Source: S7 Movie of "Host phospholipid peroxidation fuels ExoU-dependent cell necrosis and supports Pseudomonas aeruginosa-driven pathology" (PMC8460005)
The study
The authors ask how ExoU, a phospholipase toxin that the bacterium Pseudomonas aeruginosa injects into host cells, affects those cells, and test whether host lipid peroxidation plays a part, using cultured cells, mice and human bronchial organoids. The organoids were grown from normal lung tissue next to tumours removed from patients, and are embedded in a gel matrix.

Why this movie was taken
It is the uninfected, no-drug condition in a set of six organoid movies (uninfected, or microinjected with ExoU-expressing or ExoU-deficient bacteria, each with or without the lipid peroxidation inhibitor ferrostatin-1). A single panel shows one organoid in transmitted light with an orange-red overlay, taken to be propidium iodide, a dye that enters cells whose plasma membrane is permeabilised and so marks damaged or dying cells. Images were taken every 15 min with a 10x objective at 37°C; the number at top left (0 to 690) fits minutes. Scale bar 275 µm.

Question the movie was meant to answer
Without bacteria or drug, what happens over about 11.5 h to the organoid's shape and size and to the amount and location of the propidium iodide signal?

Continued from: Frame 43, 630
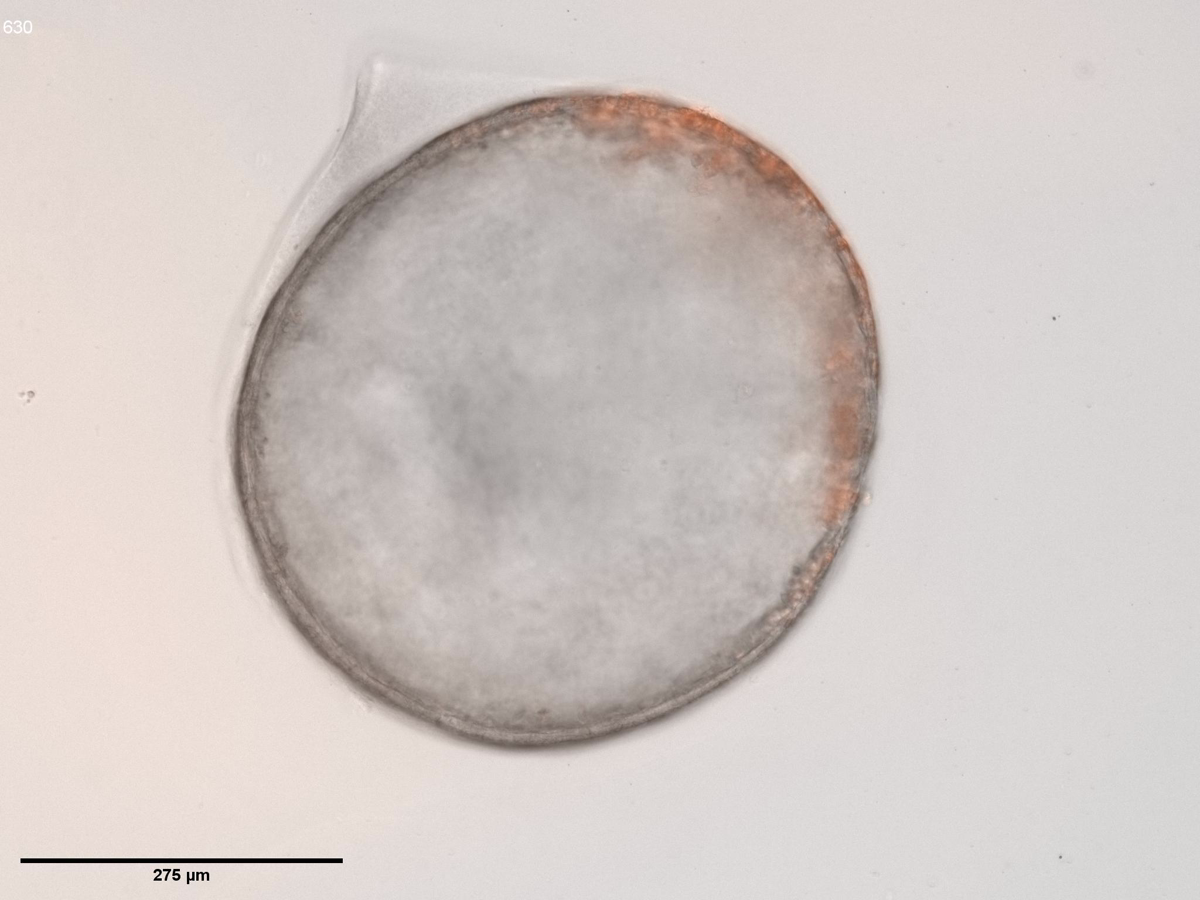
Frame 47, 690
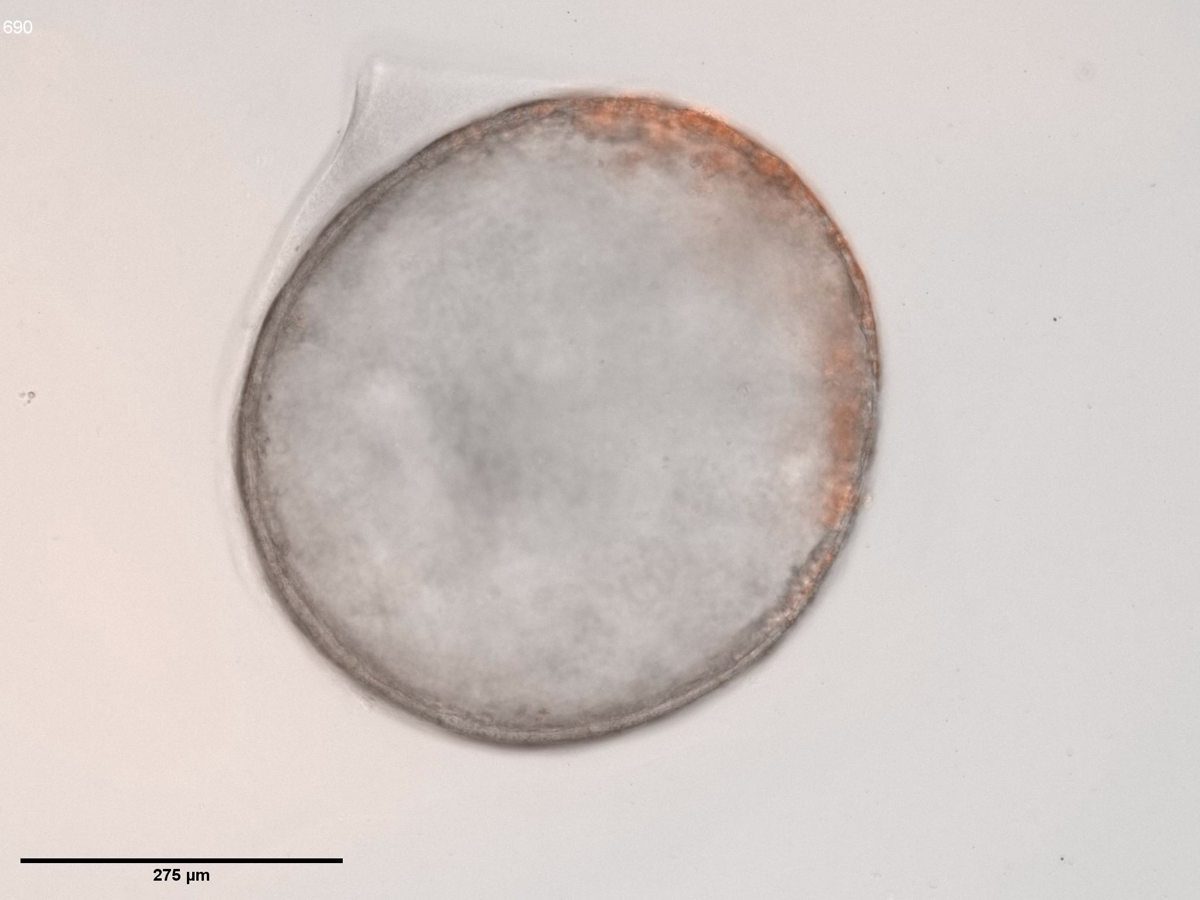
The epithelium ends the 11.5 h still sealed and inflated, with a last slight drawing-in over the final hour that leaves its width about 2% and its height nearly 3% below the start. Living cells probably keep fluid transport close to leak, with a small net loss, though slow reshaping in the gel would look similar. The organoid neither swells nor collapses, and the dent on the damaged flank is no deeper than at the start.

Propidium iodide rises only marginally in this hour, in the same arc, thicker wall and lower patch, and no discrete site has appeared on the opposite wall. Over the whole movie, membrane damage present at the start grew within one flank, quickly at first and then ever more slowly, without fully stopping. This baseline means that signal alone, or even a gradual rise in it, is not evidence of ExoU injury; spread to new wall or loss of shape would be more telling.

The dark bodies on the opposite inner face are still in place, so they are attached to the wall or its mucus and were not shed.

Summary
A bronchial organoid keeps its round form because tight junctions seal a living epithelium around fluid, and ion transport can balance leakage. In human nasal organoids, lumen size follows the activity of the CFTR chloride channel (PMC7349680). This uninfected shell stayed closed and rounded from 0 to 690 min. Its size held for almost three hours, then fell steadily by about 1.2 µm per hour, giving a total loss of 2–3% in diameter (about 563 by 578 µm to 552 by 561 µm). If shrinkage was similar in depth, volume fell by about 6–7%, so fluid balance was nearly, but not perfectly, held.

Propidium iodide marked one arc at 0 min, so some cells were already permeable. It rose fastest in the first 45 min and then ever more slowly: about half of the total gain was in place by 180 min, nearly three quarters by 360 min and over four fifths by 450 min. The brightest part of the arc levelled off near 450 min, while the thicker wall and lower patch kept rising slowly to the end. Between about 270 and 450 min one cell-sized body in the arc appeared, swelled to about 20 µm, lost its pale interior and became weakly stained, probably a single cell dying. A shallow dent in the damaged flank deepened by a few micrometres up to about 450 min and then flattened out again. Damage therefore stayed regional while the remaining epithelium held the shell closed.

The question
Without bacteria or drug, the organoid stayed round and lost only about 2–3% of its diameter. Propidium iodide increased throughout, but at a falling rate. It stayed on one flank, where it filled wall that was weakly stained or unstained at the start, and the opposite wall gained no discrete labelled cells.

The movie answers shape, size and signal location clearly for this organoid. It answers the amount of cell death only partly: cells are rarely resolved, out-of-focus wall is hidden, focus drifted slowly, and slow staining of dead cells can mimic new death. The fast early rise is best explained by dye filling cells already dead. The companion organoid given ExoU-deficient bacteria likewise starts with stained regions that fill in and keeps a closed shell, whereas the one given ExoU-expressing bacteria ends with intense signal around and across the organoid. One organoid cannot show the normal range, or by itself test ExoU or ferrostatin-1.

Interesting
1. Permeable cells cluster in the thicker flank. Death may be favoured there by crowding, poor nutrient supply or handling damage. The clustering is clear; its cause is a guess. Confocal imaging with markers for caspase-3, hypoxia, basal cells and ciliated cells could separate these.

2. Shrinkage was uneven. The unstained wall beside the tented sheet, taken to be gel, drew inward by about 15 µm while the sheet's tip stayed put; the stained wall on the other side moved outward by about 7 µm, and debris in the gel there moved with it. This points to slow deflation together with a shift or deformation of the gel. I am moderately sure of the movement, not its cause. Embedded beads, 3D volume imaging and forskolin, which stimulates CFTR-driven secretion, could test it.

3. Stained material stayed at the wall for hours without obvious clearance into the lumen, and from about 500 min stained tufts also stuck out from the outer face of the arc. Dead cells may plug the sheet, or neighbours may seal beneath them and push debris out on the matrix side. Confidence is low, because focus drifted. Membrane-labelled cells, a ZO-1 junction reporter and luminal dextran could test it.

